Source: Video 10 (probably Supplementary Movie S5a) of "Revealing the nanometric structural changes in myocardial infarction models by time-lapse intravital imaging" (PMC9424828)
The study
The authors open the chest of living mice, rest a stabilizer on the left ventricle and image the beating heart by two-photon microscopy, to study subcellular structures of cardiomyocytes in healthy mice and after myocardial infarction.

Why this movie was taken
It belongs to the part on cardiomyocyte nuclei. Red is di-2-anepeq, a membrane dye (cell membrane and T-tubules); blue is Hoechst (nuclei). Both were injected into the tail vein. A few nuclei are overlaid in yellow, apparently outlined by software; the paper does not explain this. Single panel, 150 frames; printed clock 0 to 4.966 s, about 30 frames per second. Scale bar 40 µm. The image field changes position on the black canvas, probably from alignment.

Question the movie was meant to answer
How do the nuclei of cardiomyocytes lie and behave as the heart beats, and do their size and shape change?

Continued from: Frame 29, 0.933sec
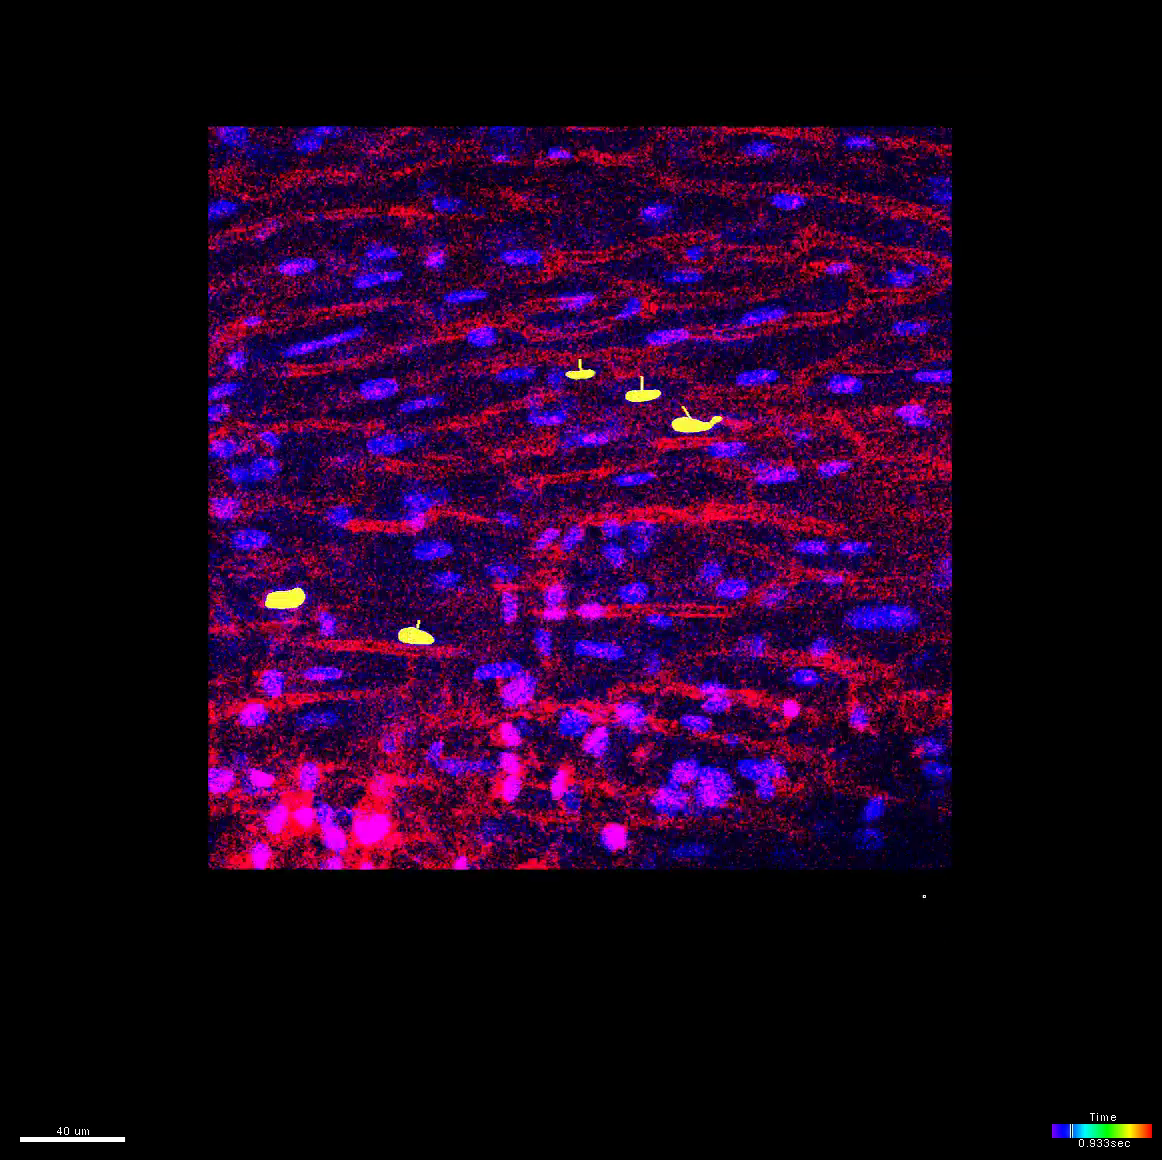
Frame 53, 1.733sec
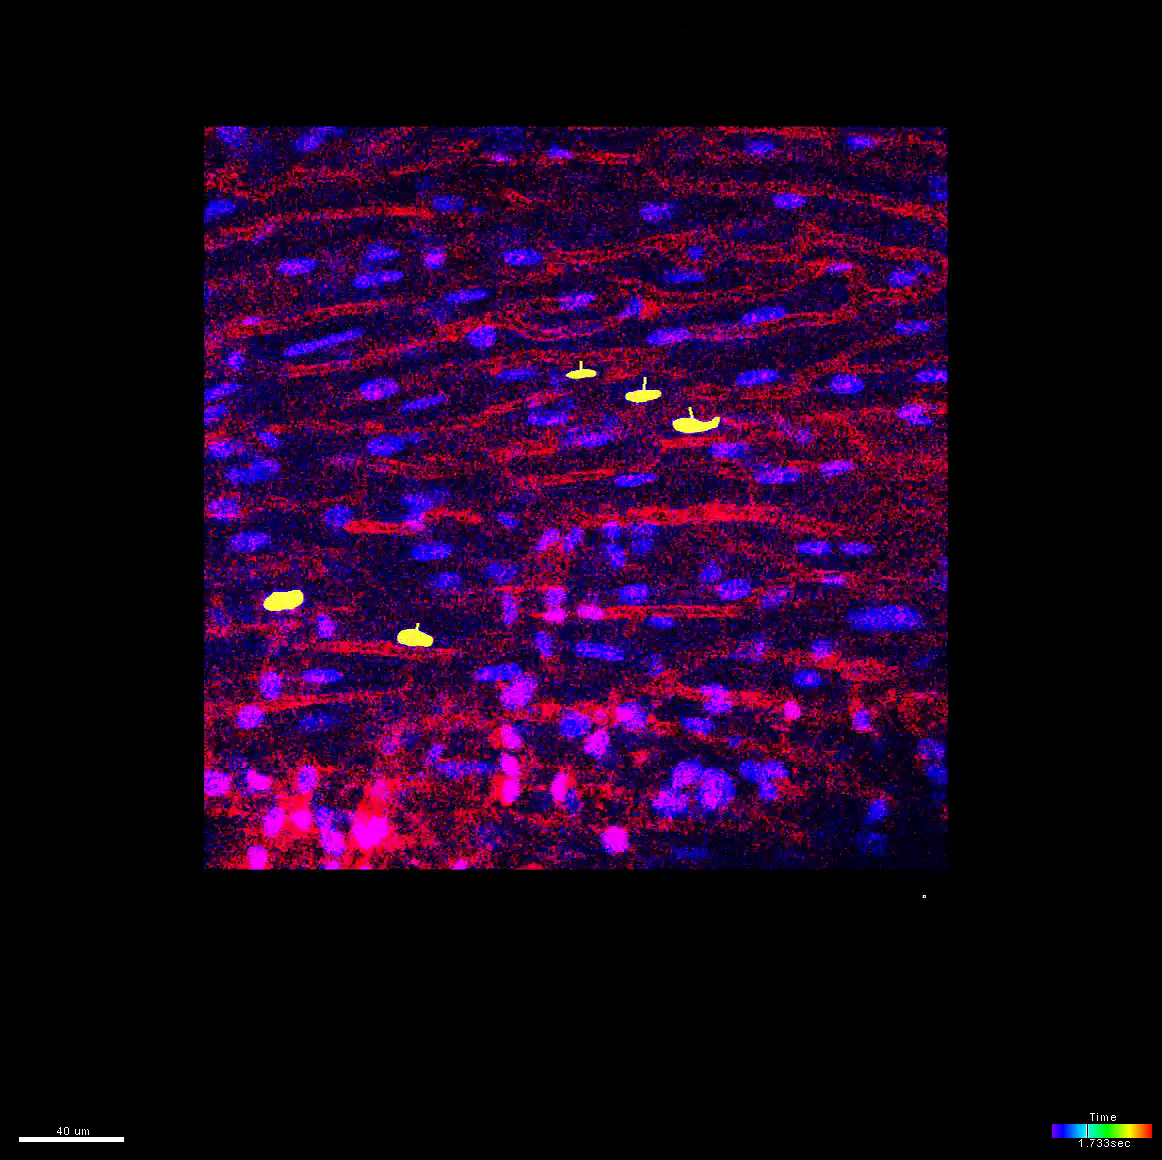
The heart has completed about six more beats and the wall is back in the same configuration, so the tissue has not visibly changed. The outlined nuclei return to within about 1 µm of their earlier places, against an excursion of up to 90 µm in the outer pair during each beat. Such close return suggests a very regular rhythm at an unchanged rate, though frame timing or selection could contribute. No drift from breathing or slow settling of the muscle shows at this phase.

During the latest beat the central nuclei again looked rounder in the fast sweep, then flattened. Their recovered size and orientation point to reversible distortion, from scanning, squeezing or both. The shorter tail on one of them probably reflects segmentation.

The crowded, strongly stained cells keep their places, further supporting that they are held in tissue. Some di-2-anepeq borders among the upper myocyte rows look crisper, probably from a small depth difference rather than membrane remodelling in under a second.

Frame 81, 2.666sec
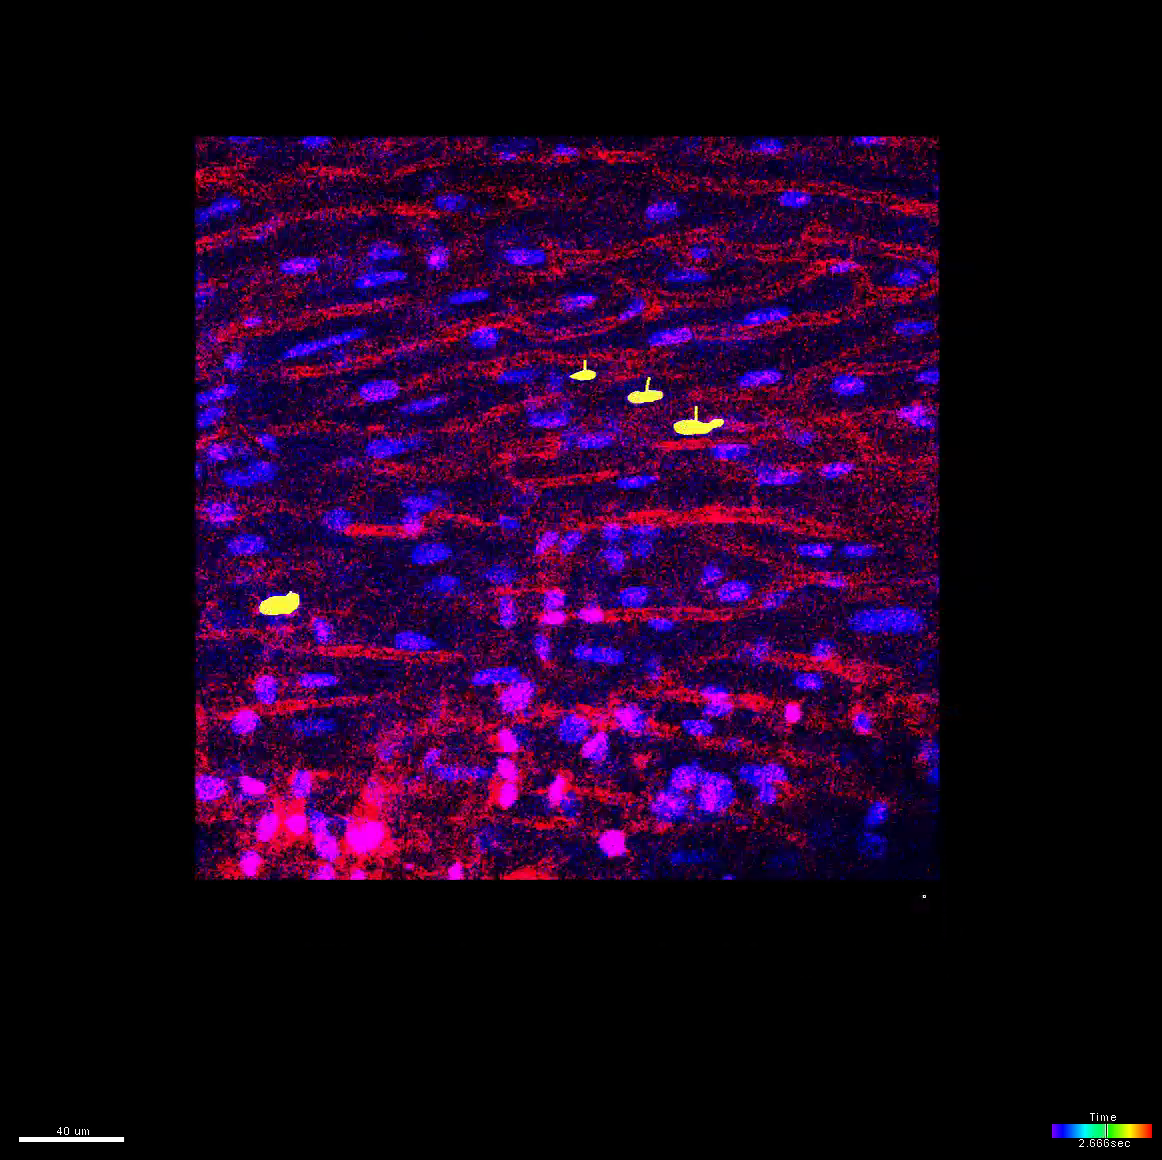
The wall made a large extra slide in this interval. From about 2.07 s it carried the myocytes up to about 80 µm from their usual path, mainly across the fibres, brought more of the crowded-cell side into view, and returned by about 2.45 s. The heart kept beating through it: rows spread again at 2.333 s, in step with the earlier 0.13 s cycle, and sweeps afterwards keep that step. The slide was therefore probably a slower movement added to the beat, such as a gasp, body movement or slip under the stabilizer; an extra beat that reset the rhythm does not fit. Nuclei lay a few percent farther apart along the fibres during it, from real stretch or a different depth.

Now the myocytes have regained their alignment and spacing, and matched nuclei lie mostly within 3 µm of their earlier positions: the upper rows sit slightly further along the fibres and the lower rows slightly the other way. This roughly 1% shear probably reflects a small phase difference rather than lasting strain.

Most outlines dropped out during the slide, and one outer nucleus never regained its own, but Hoechst still shows it in place at similar size, so tracking failed and no nucleus was lost.

Some images now repeat the one before, including the fully swept state, without pausing the beat.

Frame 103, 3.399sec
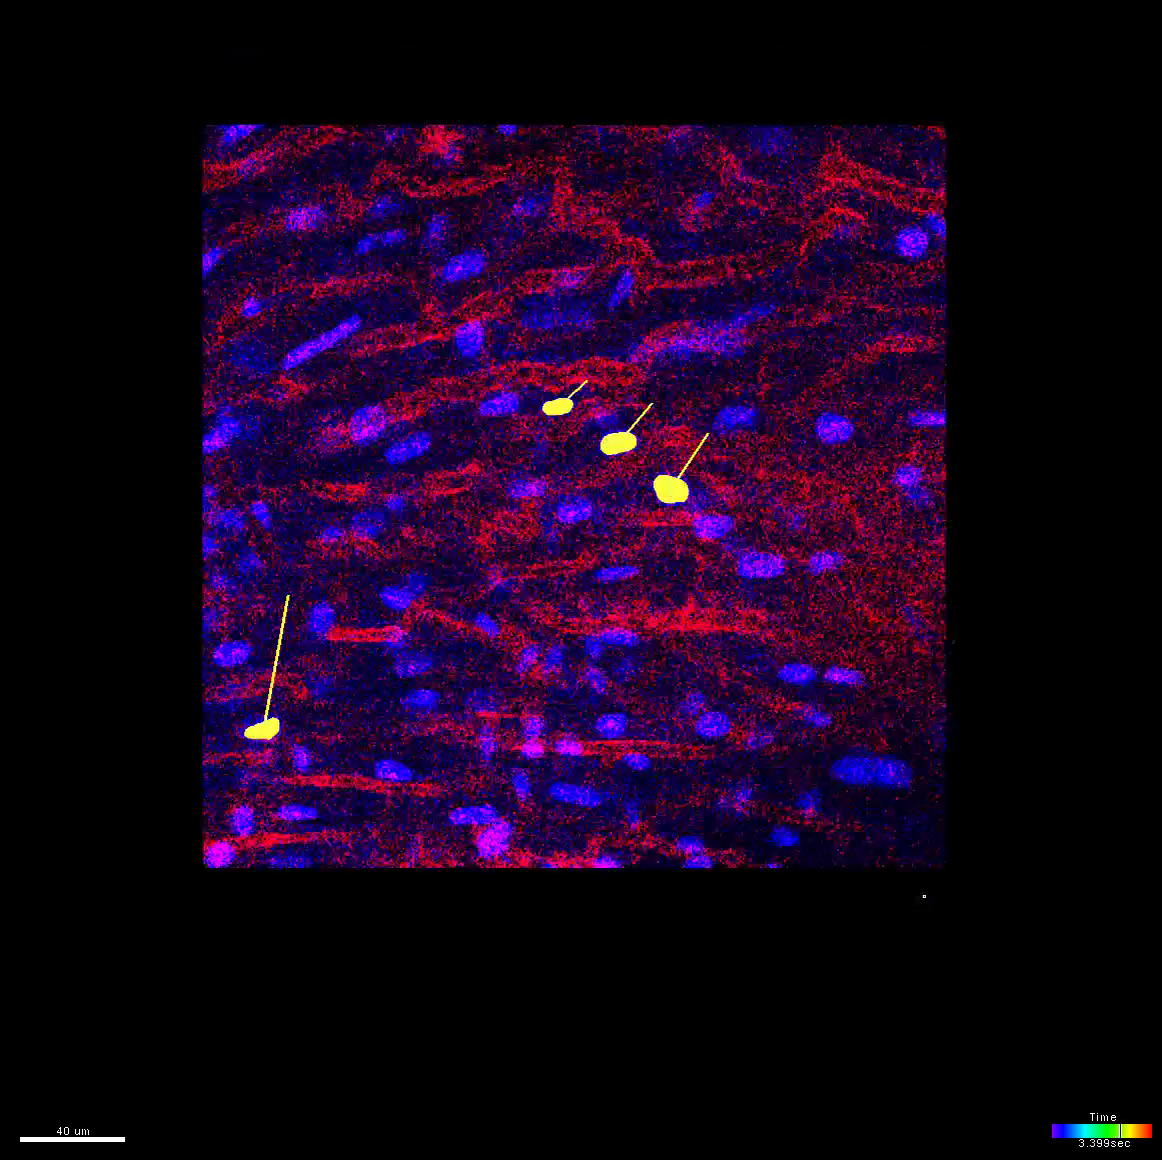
The wall is caught in another fast sweep, so its stretch relative to the previous note is a different beat phase, not lasting remodelling. The stretch is uneven: upper and middle myocyte rows spread apart by about 50-60%, while the lowest visible rows move together by about 50 µm and stretch only about 15-20%. Spacing along most rows changes only a few percent. The muscle probably moved slowly while the rows nearest the crowded edge were scanned and fast for the rest: row positions join up best from image to image if that edge is scanned first. This explains the stretch better than myocyte thickening.

Nuclear shape follows this pattern: central and neighbouring unmarked nuclei look rounder, whereas the outer nucleus, among the least stretched rows, stays flat. Motion therefore probably explains much of the rounding, though squeezing is not excluded.

Diffuse di-2-anepeq beside the trio again suggests a depth change. About every third image now repeats the one before and hides some sweeps, but those that show still fall on the 0.13 s cycle, so the rate of about 450 beats per minute stands. The sweep arrives a little later in the scan with each beat, as if the heartbeat were about 1% longer than four frames.

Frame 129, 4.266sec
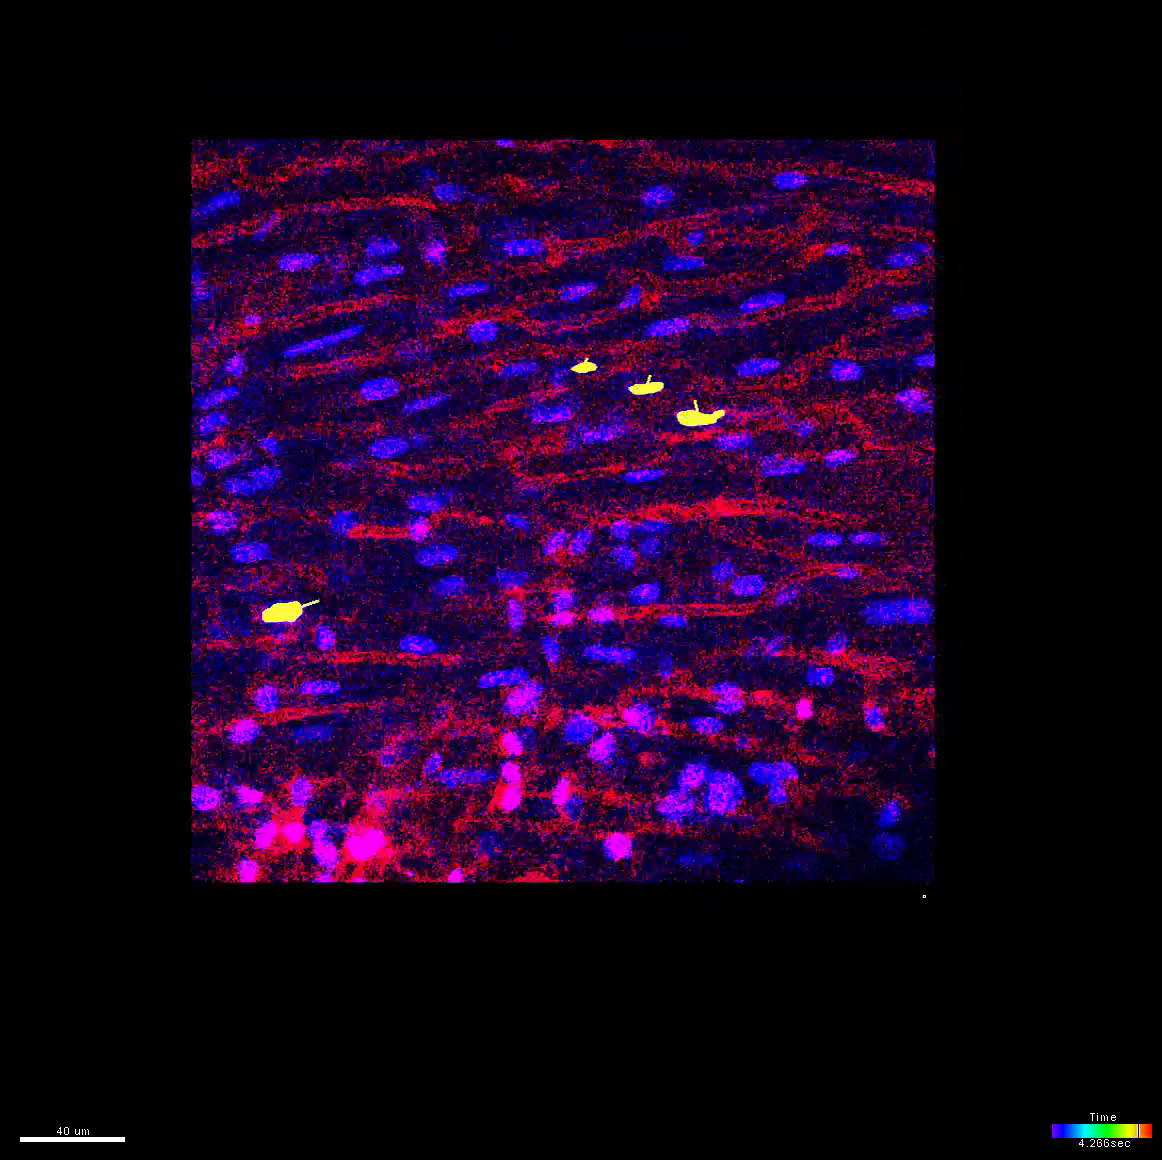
The wall has sprung back from the sweep, closing its myocyte rows without visible lasting strain. The outlined trio spans about 19 µm across the fibres instead of 31 µm, yet keeps nearly the same span along them. Nuclei in single rows move about 1-3% closer on one side of the field but about 2-4% apart on the other. Uniform sarcomere shortening would not do this, so tilt and scan distortion are likelier.

The trio and unmarked neighbours flatten together. Earlier in this latest beat, nuclei near the crowded edge looked stretched across the fibres while the trio stayed flat, so apparent shape depends on when each row was scanned. This does not exclude real squeezing. The hook's return on one central outline again suggests segmentation error.

Di-2-anepeq borders reappear beside the trio, and the crowded cells return in recognisable order, supporting a reversible depth change and cells held in tissue.

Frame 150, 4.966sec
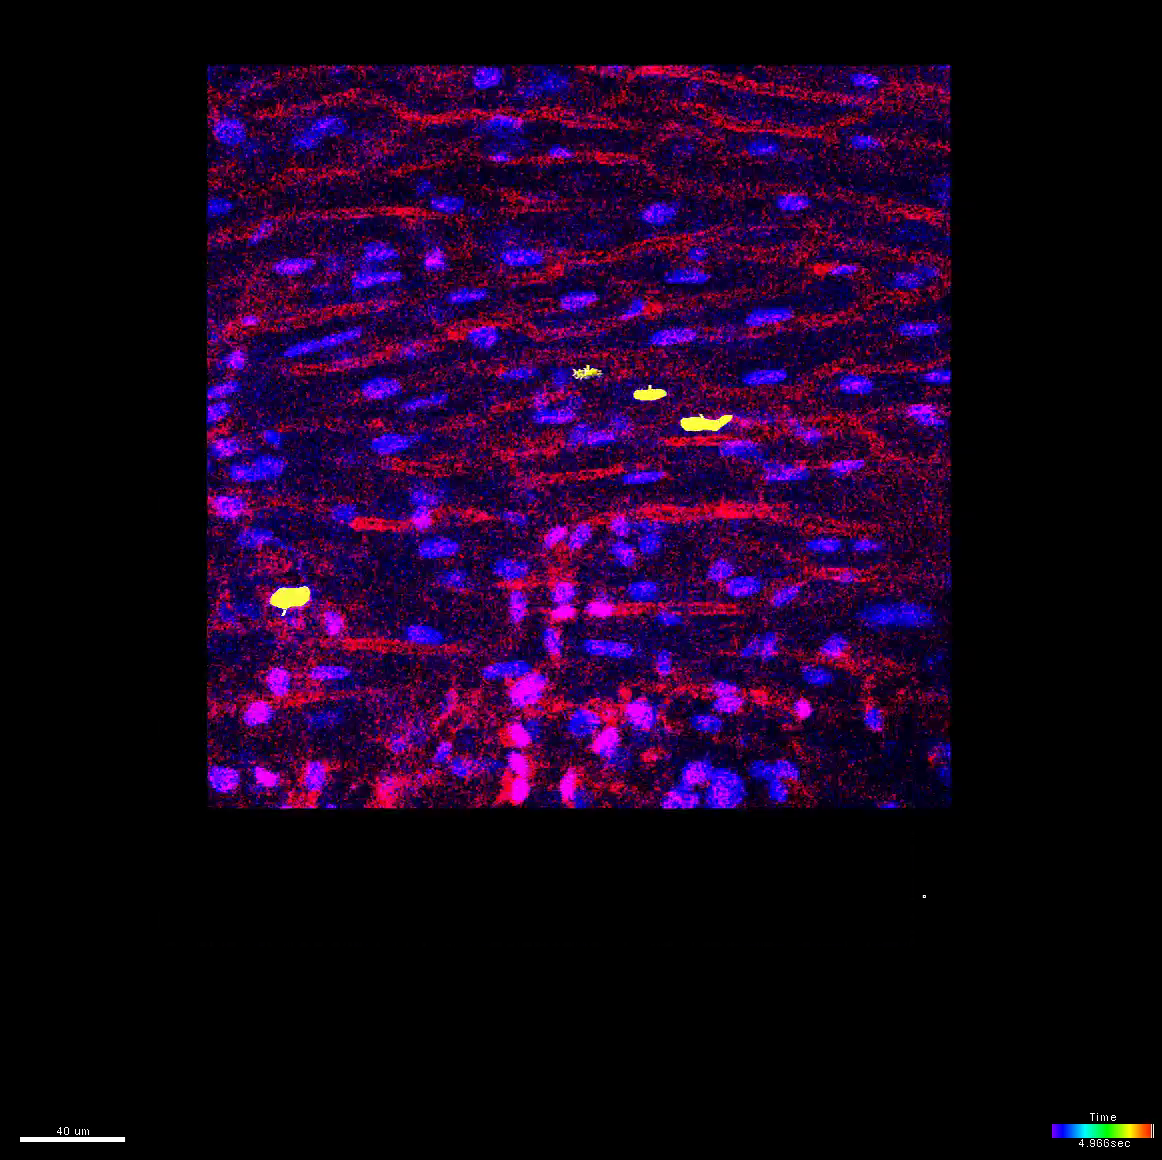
The heart has beaten several more times, and the wall has again sprung back with its myocytes aligned and no obvious lasting strain. Most matched nuclei lie within about 9 µm of their previous places. Rows close by roughly 3-4% across the fibres, yet spacing along them grows about 1-2% in upper rows and falls 2-3% in lower ones. That mismatch fits a small difference in phase or scan timing better than uniform sarcomere shortening.

In the sweep just before, unmarked nuclei near the outlined outer nucleus stretched across the fibres while the trio stayed flat, the reverse of 3.399 s. The sweep now runs over into the next image and distorts its crowded-edge rows, where rows spread by about 70%. The outer nucleus's outline shrank to a wedge with some 40% less area, so segmentation probably failed there too. That nucleus is now oval again at its former size. Because the affected nuclei change with the timing of the scan, motion probably explains most of the apparent deformation; mild squeezing remains possible.

One central outline is now speckled, probably from incomplete segmentation. The brightest crowded cells mostly lie beyond the field edge, so they were not necessarily lost. Overall, the nuclei are carried with the wall and recover their form, but true contraction cannot be isolated.

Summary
The ventricular wall moves as a tethered sheet: myocytes pull on matrix and on each other, and nuclei travel with their fibres. Di-2-anepeq outlines aligned borders, and Hoechst shows mostly elongated nuclei parallel to them. At 0.066 s a fast sweep spreads the rows across the fibres, and by 0.099 s they spring back. The same configuration recurs at 0.933 and 1.733 s. The cycle takes about four frames (0.13 s, about 450 beats per minute).

From about 2.07 to 2.45 s the wall slides up to about 80 µm off its usual path, mainly across the fibres, and returns. By 2.666 s matched nuclei are again mostly within 3 µm of earlier positions, without visible lasting strain. The beat keeps its step through this slide and after it. The later pattern only looks irregular, because about every third image repeats the one before and the sweep slowly slips later within the scan. This slip is why only some rows are stretched at 3.399 s. By 4.966 s the fibres are aligned again. Sarcomere shortening was never isolated from tilt and scan distortion: the hint at 0.099 s was gone at the same beat phase by 0.900 s.

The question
Partly answered. The elongated nuclei lie along the fibres and keep their order and orientation as the wall carries them; 0.000, 0.933 and 4.966 s show this well. At matched phases their size and shape recover, so any deformation is reversible.

Apparent size and shape do change within each beat: outlined areas are largest in the sweep, as at 0.066 s, and the authors' own area trace of the same outlines peaks once per beat. Most of this is probably motion during scanning. Unmarked nuclei measure about 1.5 times taller across the fibres where rows are stretched 1.7-fold, keep their length along the fibres within about 2%, and stay unchanged where rows are unstretched. The height of one outlined nucleus follows row stretch almost exactly. Real squeezing of a few percent, as in isolated myocytes (PMC12611788), would be hidden. Single-plane areas and unreliable outlines cannot give volume, and no myocyte marker confirms which nuclei are cardiomyocytes.

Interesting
1. The slide at 2.07–2.45 s is added to a beat that does not lose step. A gasp, body movement or stabilizer slip could do this. Regular ventilation is less likely, since at about 95 breaths per minute, used in a similar mouse preparation (PMC6079295), it should recur several times in 5 s, and an ectopic beat would have to leave the timing unchanged. Confidence is high for the slide and preserved step, low for its cause. Simultaneous ECG and ventilator traces with unaligned raw frames would decide.

2. Some fibres carry closely paired nuclei in line, about 16 µm apart, and one Hoechst body about 25-30 µm long looks two-lobed at about 2.07 and 3.399 s. These may be binucleated myocytes, common in adult mice, or abutting neighbours. Confidence is moderate. Z-stacks with PCM1 and a membrane label, plus DNA content, would test this.

3. Small nuclei, several strong in both dyes, form a file crossing the fibres and keep their order from 0.000 to 4.966 s. They may mark a vessel wall or adherent leukocytes, perhaps linked to the crowded cells at the edge. Confidence is high for persistence, low for identity. Fluorescent dextran, CD31 and CD45 labelling would distinguish them.

